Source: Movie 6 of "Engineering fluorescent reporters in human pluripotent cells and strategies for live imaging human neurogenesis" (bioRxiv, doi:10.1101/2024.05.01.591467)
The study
The authors use piggyBac transposon integration to make human pluripotent stem cell lines carrying fluorescent reporters, differentiate them into neural rosettes (spinal cord or cerebral cortex), and film cell behaviour in the living tissue.

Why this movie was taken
It is part of the description of actin in cortical rosettes at about day 28-30 of differentiation. Cells come from the human iPSC line ChiPS4 expressing F-Tractin-mKate2, which binds filamentous actin; no drug or mutation is described. The single grey channel shows F-Tractin; there is no separate nuclear marker. One panel shows a cropped strip of rosette neuroepithelium, in which a progenitor is followed around its division. In rosettes the apical surface faces the centre and the basal side the periphery. Confocal imaging, 63x oil objective, optical slices 0.8 µm apart, one stack about every 310 s. The printed clock runs from -130 to 139 min; the event set as zero is not stated. Scale bar 10 µm.

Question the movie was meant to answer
Where is F-actin in a cortical progenitor over time, and how do the cell's shape and position change around its division?

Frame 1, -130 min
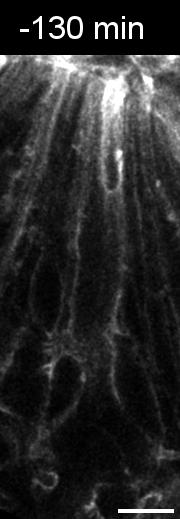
This strip of cortical rosette is a pseudostratified neuroepithelium. Each progenitor is a thin cell whose apical process ends at the rosette centre, while its nucleus-bearing body sits somewhere along the apicobasal axis. In neuroepithelia generally, adherens junctions backed by actomyosin tie neighbouring apical endfeet together. Nuclei move basally after division and return apically before mitosis, so cells round up and divide at the apical surface. F-Tractin-mKate2 reports filamentous actin, so the film can show how cortex, processes and junctions are remodelled as a progenitor moves and divides.

At -130 min the tissue is polarised and mostly in interphase form. F-actin is densest in the apical band, as expected of a junctional belt, and fine cortical lines run basally from it as tightly packed processes. Deeper in, these lines spread around wide, dark, spindle-shaped spaces, probably cell bodies filled by nuclei, though no nuclear marker confirms this. One body deep in the epithelium bears short actin spikes, probably filopodia-like contacts with neighbours. One apical process is much brighter than the rest and ends basally in a rounded loop; it may hold more F-actin or simply express more reporter. I see no clearly rounded mitotic cell at the apical surface, and the cell that will divide cannot yet be identified.

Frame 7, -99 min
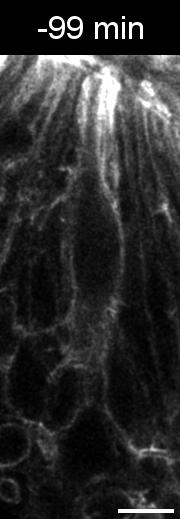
A progenitor in the middle of the strip now stands out as the likely one to follow, and its cell body is shifting slowly toward the apical surface. Its cortical F-actin outlines a smooth spindle around a dark interior, probably the nucleus. Both ends of this interior move apically by a few micrometres, and the apical shoulder tapers into the process above. The shift fits an early apical nuclear return in G2, though drift through the optical section could contribute. F-actin-rich cytoplasm fills the narrowing part just basal to the body, where contractile actomyosin could push the nucleus, but this movie does not test that.

The rounded loop of the bright process thins and flattens against this cell's flank, perhaps squeezed by the advancing body, so it was not a stable ending. Apically, the cortex of an adjacent endfoot brightens. Short actin spikes on lateral membranes appear and vanish between time points, suggesting rapid protrusive turnover. No cell has rounded for mitosis.

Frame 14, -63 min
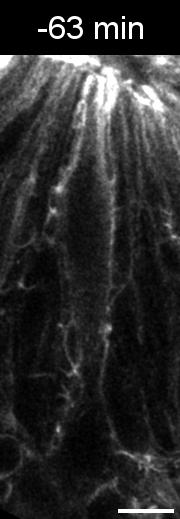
The followed progenitor remains a bipolar interphase cell, and its body advances only slightly toward the apical surface. The apical tip of its dark interior, probably the nucleus, gains about 3 µm or less, while its basal limit becomes too indistinct to track. This fits a slow or intermittent G2 return, but a change of shape or optical plane could explain it too.

Cell shape changes more clearly: the body briefly bulges above a tight basal neck, then becomes a longer, smoother column, and the F-actin-rich cytoplasm beneath it thins. A basal squeeze followed by relaxation is possible, though untested. The cortex I assigned to an adjacent endfoot now runs continuously into this cell's flank, so it probably borders its own apical process.

Along that flank, actin spikes and beads form and vanish within minutes, probably exploratory contacts with neighbours. Rounded basal neighbours lose their outlines, by moving or leaving the optical section. The apical F-actin belt persists, without mitotic rounding.

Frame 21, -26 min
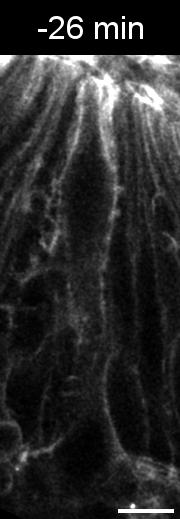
The followed progenitor is still in bipolar interphase form, but its dark interior, probably the nucleus, has become more compact and sits nearer the apical surface. Its basal limit, lost at -63 min, is readable again several micrometres higher, whereas its apical tip has gained only a couple of micrometres. The body widens slightly around it, and F-actin-containing cytoplasm fills the narrower column beneath. This supports continuing apical nuclear return, although a shifted optical plane could shorten the outline too.

From about -47 to -37 min, F-actin brightens along one basal flank, then fades. Local contraction could help push the nucleus, but the segment lies far below it, and may partly belong to a neighbour.

Protrusions change more quickly: actin spikes near the body's basal shoulder lengthen and branch among neighbours, then retract into ruffles, while short knobs appear on the opposite flank. They probably probe or remodel lateral contacts. The apical attachment remains narrow and F-actin-rich, with no mitotic rounding.

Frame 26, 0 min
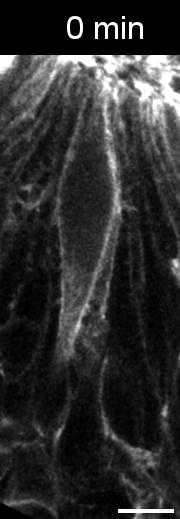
The followed progenitor is probably entering mitosis, with its nuclear envelope breaking down between -5 and 0 min. At -11 and -5 min its dark interior is a sharply bounded ovoid, strengthening the view that it is the nucleus, and a thin F-Tractin-positive rim lines its basal face. The rim is not distinct at -16 min and is gone at 0 min, so F-actin probably gathers briefly at the basal nuclear surface just before breakdown. Other human cells build perinuclear actin in late G2 and early prophase, where it helps position centrosomes (PMC7262599); its role here is untested. At 0 min the interior roughly doubles in brightness, nearly matching the basal cytoplasm, as expected if previously excluded reporter mixes in. Neighbours change too, so a small shift of optical plane could contribute.

The basal nuclear edge moves several micrometres apically between -26 and -11 min, then slips back by about 2 µm. The cell has not rounded, and its nuclear region remains several micrometres below the apical surface. From -11 min, F-actin-rich cytoplasm fills a basal taper; by 0 min one flank has pulled inward, separating from a neighbouring border, with small actin-rich protrusions in the gap. Early cortical remodelling probably narrows this basal part.

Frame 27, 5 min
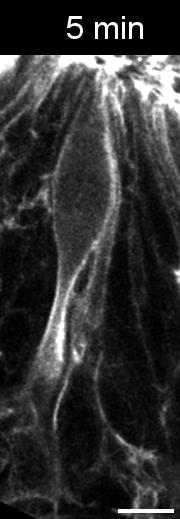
The followed progenitor is squeezing its basal side into a thin process while its body gathers apically, an early step of mitotic rounding. Within one interval the column beneath the body narrows from about 4-5 µm to roughly 2 µm, and the widest part of the body shifts a few micrometres apically. The interior stays evenly grey with no nuclear rim, which strengthens the case that the nuclear envelope has broken down.

Below the new neck, the cell appears to continue into a flared, F-actin-rich basal process, so the taper seen at 0 min was probably not its end. F-actin brightens sharply along one flank there for about 8 µm, possibly a contractile bundle emptying the process, though myosin is not labelled and a neighbour's membrane or a shifted optical plane could contribute.

A neighbour's branched actin protrusions touch the body's opposite flank. The cell still tapers apically and is not yet spherical.

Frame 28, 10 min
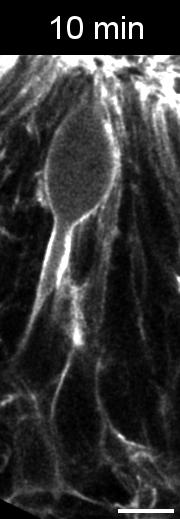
The followed progenitor is now rounding for mitosis, drawing its contents apically into a compact ovoid while keeping a thin basal process. In one interval the constriction below the body moves about 10 µm toward the apical surface and becomes a sharp neck. The apical shoulders fill out, although the body still tapers toward its apical attachment. Its interior remains evenly grey, consistent with mixed mitotic cytoplasm, inside a smooth, continuous F-actin cortex; rising cortical tension probably drives the rounding.

The flared basal region seen at 5 min has largely emptied, leaving a process that tapers to about 1 µm before fading from view. This supports basal contents flowing into the body. Dense F-actin now lies along one side of the neck, more than 10 µm apical to its previous position, as if contraction travels with the emptying front. The bundle could have moved or reassembled, and its basal tip diverges from the process, so a neighbour may contribute.

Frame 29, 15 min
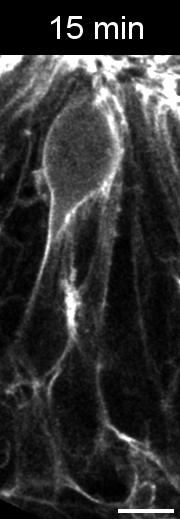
The followed progenitor is finishing the emptying of its basal process and rounding further against the apical surface. At 10 min the process still held a grey column of cytoplasm about 2-3 µm wide between two F-actin-rich flanks. Now those flanks meet just below the body, and only a single thread, about 1 µm wide or less, continues basally for nearly 20 µm. The process is therefore thinned rather than withdrawn so far. In human fetal forebrain, radial glia keep their basal fibre through mitosis, whereas earlier neuroepithelial cells retract it (PMC5290330), so this cell at present looks more like the former.

The body's widest part moves about 3 µm apically and its apical shoulders broaden, although a short basal taper remains. Rising cortical tension probably drives this, with the emptied cytoplasm adding volume.

The dense F-actin flank has shrunk to a short segment on the new taper, consistent with transient contraction. The brightening, branched patch deeper in lies to one side of the thread, but fine strands reach from it toward the new taper. It could be a second branch of this cell's process or a neighbour's protrusion. No division plane is visible.

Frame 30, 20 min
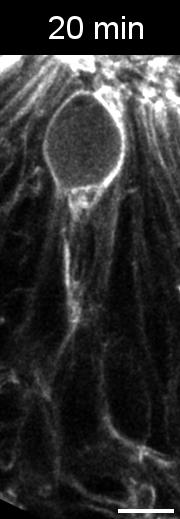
The followed progenitor has completed most of its mitotic rounding, closing its basal taper into a nearly spherical body. Its width stays near 14 µm, but it shortens from about 24 to 17 µm, mostly because the basal end moves up by roughly 8 µm. The apical shoulders also fill into a dome, so F-Tractin now outlines a smooth, closed cortex. This fits rising cortical tension with hydrostatic pressure, neither measured here. The interior shows no furrow or nuclear rim. A faint, reporter-poor streak along its apicobasal axis may be chromosomes beginning to align, consistent with prometaphase or metaphase, though chromosomes are unlabelled.

Just below the new base lies a small F-actin-rich wedge, probably collapsed cortex or the root of the basal process. The thread seen at 15 min survives only as a faint, blurred band; it may have thinned or left the optical plane, so its loss cannot be claimed. A bright strand runs from near the wedge toward the deeper patch, favouring a second branch of this cell's process, although a neighbour remains possible.

Along one apical flank, dense F-actin probably combines the cell's cortex with compressed neighbouring processes.

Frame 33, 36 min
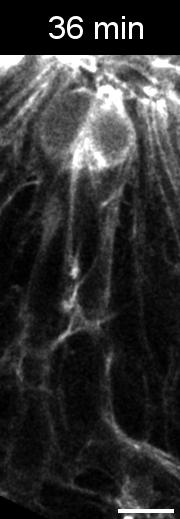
The followed progenitor has passed through metaphase and divided into two side-by-side daughters at the apical surface. At 26 min a reporter-poor band about 3 µm wide runs apicobasally through the middle of the still round cell, probably the metaphase plate seen edge-on. By 31 min the band is gone and the cell is about 1 µm wider parallel to the surface and flatter basally, probably in anaphase. By 36 min a dense F-actin partition separates the daughters, so ingression was largely completed within about 5 min. It lies roughly along the plane the plate predicted, apicobasal and slightly tilted, which could leave both daughters with an apical attachment.

F-actin gathers along the basal cortex first, and the partition then opens basally into an inverted V. This fits a contractile furrow closing from basal to apical, as in other neuroepithelia; abscission cannot be judged. One daughter looks dimmer, probably because it lies partly out of plane.

Two possible basal routes are visible. A thin thread, already present at 26 min, runs from one limb of the V to beads about 20 µm deeper, so that patch is probably part of this cell's retained process. Beneath the dimmer daughter, a blurred grey swelling appears along the path of the thread seen at 15 min. The process may have two branches, or one may be a neighbour's.

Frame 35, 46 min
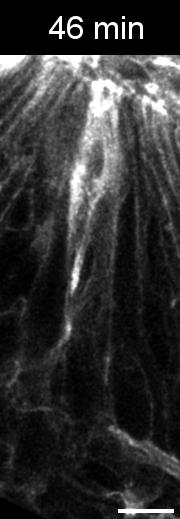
Both daughters are leaving their rounded mitotic form and re-extending basally. At 41 min the brighter daughter's base carries small F-actin-rimmed spheres, about 1-2 µm wide, and a similar sphere buds from the grey swelling beneath its sister. All are gone by 46 min. They are probably blebs, released as cortical pressure relaxes after division. The brighter daughter's thread widens to about 2 µm with beaded walls, as if cytoplasm is re-entering it.

By 46 min that daughter is a spindle with a thicker basal column, and dense F-actin lines one flank and an 8 µm stretch of process, perhaps supporting re-extension. A darker oval, about 3 by 7 µm, appears basal to the former cell centre. It could be a re-forming nucleus, but it is still brighter than the sister's cytoplasm, so reporter exclusion is not established and it may only be less bright cytoplasm between folds of cortex.

The dimmer sister was still round at 41 min. By 46 min its base lies about 6 µm deeper and its body tapers toward the swelling, which is probably cytoplasm refilling a second basal route. The original process now joins the brighter daughter, so the inverted V at 36 min was probably partly its root. Both daughters may have received a basal branch, though a blurred neighbour could mimic the second.

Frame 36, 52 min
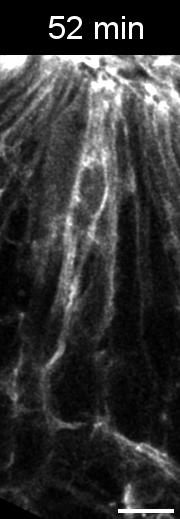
The brighter daughter is moving its body basally and regaining a bipolar interphase shape, while its sister lengthens beside it. The apical edge of the darker oval, possibly its nucleus, shifts basally by about 4-5 µm in one interval, faster than the slow pre-mitotic ascent. The oval broadens from about 3 to 4 µm, but its interior is still at least as bright as mixed mitotic cytoplasm, so its identity stays open. As it descends, the cytoplasm above narrows into an apical process and F-actin caps the oval apically. Actomyosin could push from there. In mouse cortex, neighbours squeezed by mitotic rounding recoil and help propel daughters basally in a fast first phase (PMC5931692), so passive displacement is equally plausible.

The sister has become a grey column whose base meets the refilled swelling beneath it and carries F-actin-rich ruffles. Both daughters are therefore re-extending basally while still reaching the apical zone.

The brighter daughter's dense F-actin flank thins, and the 8 µm bright stretch of process disperses into beads, suggesting transient assemblies rather than lasting cables. Its basal process now looks continuous well beyond its former beaded end, curving sideways deep in the tissue. Either it has extended or, more likely, a retained process has come into plane.

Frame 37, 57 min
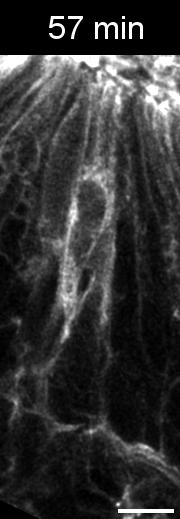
Both daughters now have elongated, apically tapered bodies. The brighter one continues basally, but more slowly: the apical edge of its darker oval descends by about 2.5-3 µm this interval, compared with 4-5 µm in the last, while the oval widens only slightly, to about 5 µm. Its interior dims further, as expected if a nucleus is expelling reporter, though a changing section would look similar. The F-actin cap moves with it, and the cytoplasm above thins into fine apical lines. A cap that stays attached fits actomyosin following or pushing the body, but the cortex could simply be closing in behind it.

The sister lies along the other flank, now outlined by thin cortical lines as a spindle about 5 µm wide and over 20 µm long, with F-actin foci at its base. Its interior also dims, by about a quarter. The two daughters are thus returning to a similar bipolar form at about the same time.

In the brighter daughter F-actin concentrates along one flank and in the column below, while the curved basal process dims; actin turnover or a shift out of plane could explain this. The column on its far side, which brightens and continues into a thin thread, already lay beneath the rounded cell before division, so it is probably a neighbour's process rather than the sister. A diagonal strand and a sharp dark gap separate the two basally.

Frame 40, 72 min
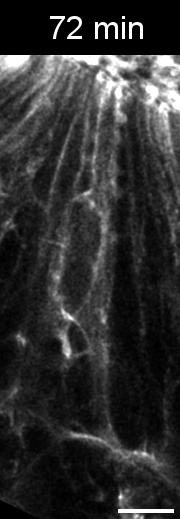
The brighter daughter keeps shifting its cell body basally, now mostly by lengthening rather than sliding. The apical edge of its interior descends only about 3-4 µm in 15 min, slower again, while its basal limit, marked by F-actin from 61 min, moves about 5 µm between 61 and 72 min. The interior is now about 19 by 6 µm and dimmest in its basal half. It is probably cell body cytoplasm with a nucleus lying basally, but no nuclear border is clear. The apical F-actin cap thins into an arch, while F-actin builds at the basal end, so pushing from above alone looks less likely.

The sister's apical part thins into a darker process between two cortical lines, while its base becomes indistinct, so its descent cannot be measured.

The basal process beneath the brighter daughter becomes a bright, club-ended branch with changing side spikes. Its link to the deep curved process is no longer visible, through retraction or loss from plane, so inheritance of that process is less certain.

The adjacent column fills basally along its thread, by about 5 µm per interval until 66 min. A strand from the daughter's base now arcs onto it: perhaps a contact with a neighbour, or this daughter's own basal route.

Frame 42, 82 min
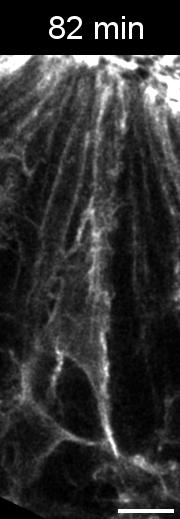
The brighter daughter now appears within a funnel-shaped body drawn out into a basal process, so it is probably regaining its full bipolar form. The arc that met the adjacent column at 72 min becomes the smooth, concave margin of a grey sheet about 8 µm wide, narrowing into that column's thread. That thread may therefore be this daughter's own basal route, or a neighbour's process that the daughter now overlaps. The cortical lines flanking the sister also run toward the opposite side of the sheet, so the sheet could include parts of both daughters.

The basal shoulder descends by about 3 µm per interval. F-actin builds along the outer flank and process over roughly 20 µm, perhaps stiffening or pulling on it. The basal club thins and lengthens into a beaded spike, lying over or beside a dark space that is probably a neighbour's body. Apically, the arched cap folds into a ruffled ring, then an inverted V, suggesting excess cortex being remodelled behind the body.

The bounded interior seen at 72 min is lost, probably because the slice now grazes cortex and cytoplasm, so nuclear movement cannot be judged.

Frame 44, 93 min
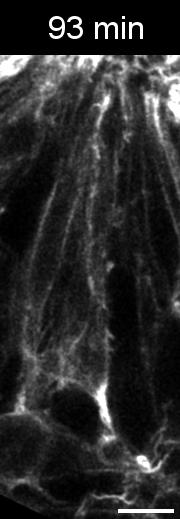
The daughter is still spreading its cell body basally while compacting F-actin at the top of its basal process. The arched basal margin descends by about 2 µm per interval, somewhat slower than before. The actin-rich stretch, once about 20 µm long, dims apically by 88 min and by 93 min is a thick wedge of about 8 µm where body meets process. Contraction or bundling there could pull the body down or brace the narrowing, but myosin is unlabelled. Changes in the apical belt and neighbours suggest a shifted optical plane by 93 min, which could contribute.

The beaded spike has shortened to a knob by 88 min, so it was probably an exploratory protrusion. Loops on the outer flank give way to short spikes. The neighbouring dark space becomes shorter and rounder, perhaps compressed by the advancing body.

At 88 min the process appears continuous with a deeper F-actin patch, which then brightens and bears branches: possibly its basal ending, or a neighbour's protrusions. The apical inverted V is gone, by remodelling or loss from plane; the nucleus remains unresolved.

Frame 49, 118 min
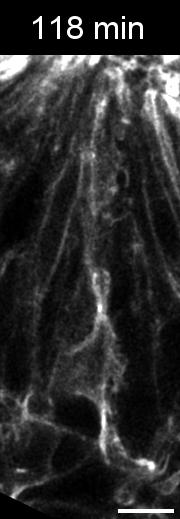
The daughter is probably settling its cell body deep in the epithelium and closing its apical side down to a thin process. From 97 min an F-actin-rich knot marks the body's apical end. It shifts basally by about 4-5 µm by 113 min, then stalls, while the arched basal margin descends only about 2 µm overall. The body therefore becomes more compact between a new neck and the basal process. A cap contracting behind a nucleus would fit, but the nucleus remains unresolved and the neighbour's dark body could be squeezing the neck.

The F-actin wedge thins and disperses along a longer process, so it was a transient assembly. Beside it, a slender spike at 108 min lengthens, then becomes a ruffled flank. By 118 min a strand from the process runs continuously to the deep F-actin patch, strengthening its assignment as this cell's basal ending, although overlap remains possible. Apically, a thin line links the knot to the junctional belt, suggesting retained bipolar attachment and a progenitor-like shape; fate is not shown.

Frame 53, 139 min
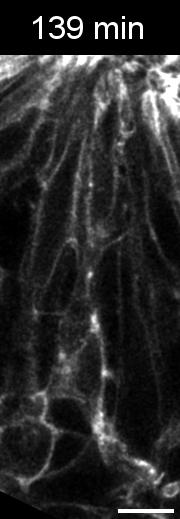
The daughter's basal process is becoming a continuous F-actin-rich strand with a broadened foot, while the grey cytoplasm beside it thins. The apical knot is brightest and most compact at 123 min; by 128 min its actin is dispersed along a fine line that joins the process, then a smaller focus reforms only 2-3 µm further basally. The stretch beside the neighbour's dark body widens from about 1.5 to 4 µm and stays linked to the deep patch, perhaps anchoring the cell basally, though process and patch may overlap.

From 128 min a dark gap opens between the strand and the grey sheet, which narrows from about 8 to 5 µm and gains bright foci by 139 min. The gap may be the daughter's nucleus, with the strand as its cortex, or an intercalating neighbour. My single funnel-shaped body is therefore less secure: sheet and process may belong to different cells.

New outlines of neighbouring cells suggest a partly shifted plane. Short side spikes keep turning over, and neither daughter's fate can be judged.

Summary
Cortical progenitors span a packed neuroepithelium, anchored apically by an F-actin-rich junctional belt. Their cell bodies move along the apicobasal axis, and they divide at the apical surface. From -130 to -11 min the followed progenitor stayed bipolar while its probable nucleus moved slowly and unevenly toward the apical surface. At -11 and -5 min F-actin lined the basal nuclear face; at 0 min the rim was gone and the interior grey, probably nuclear envelope breakdown, which may be the unstated zero. From 0 to 20 min its basal side emptied into a thin thread and the body rounded apically, probably through rising cortical tension. A reporter-poor apicobasal band at 26 min was probably the metaphase plate; it vanished by 31 min, and two side-by-side daughters were separated by a dense F-actin partition at 36 min. By 46 min both daughters were lengthening basally. The brighter one moved fastest at 46-52 min, then more slowly; its sister was a tapered spindle beside it at 57 min. From 82 min overlapping cells and changes of plane made the outlines uncertain. By 139 min an F-actin-rich strand reached the deep tissue, perhaps as a basal process. Neither daughter's fate can be judged.

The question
The movie answers this partly: clearly through division, less securely afterward. In interphase F-actin is densest in the apical belt and outlines cortex, processes and short lateral spikes that turn over within minutes (-130 to -26 min). It lines the basal nuclear face just before envelope breakdown (-11 to -5 min), concentrates along the emptying basal flank and neck (5-15 min), surrounds the rounded body (20 min) and fills the partition between daughters (36 min). Afterward it caps the brighter daughter's body apically (52-57 min), then also gathers basally and in the process (72 min). The cell changes from spindle to sphere to paired daughters, and both daughters elongate basally. Before division the dark interior is a good guide to the nucleus; afterward the daughters' interiors stay too bright to identify it securely. A single displayed plane leaves late lineage and process inheritance unresolved.

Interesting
1. The basal process empties within about 15 min (0-15 min), while dense F-actin shifts apically with the neck. A travelling contraction could drive cytoplasm into the rounding body. I am confident of the emptying, but unsure of contraction. Myosin II imaging, local laser ablation and acute ROCK inhibition could test it.

2. A thin basal thread is clear at 15 min, another strand meets the rounded cell by 20-26 min, and after division each daughter lengthens along one of these paths. The process may be retained and shared between two branches, unlike early human neuroepithelial cells, which retract it (PMC5290330). Confidence is moderate for retention and low for sharing, because the sister lies partly out of plane. Sparse membrane labelling, full three-dimensional tracking and later fate markers would help.

3. F-actin lines only the basal nuclear face for about two time points before envelope breakdown. It could brace or push the nucleus, or help place centrosomes, as perinuclear actin does in other human cells (PMC7262599). I am confident of the rim and its timing, but not of its function. Faster imaging with a nuclear envelope and centrosome marker, and disruption of the LINC complex or formins, could test it.

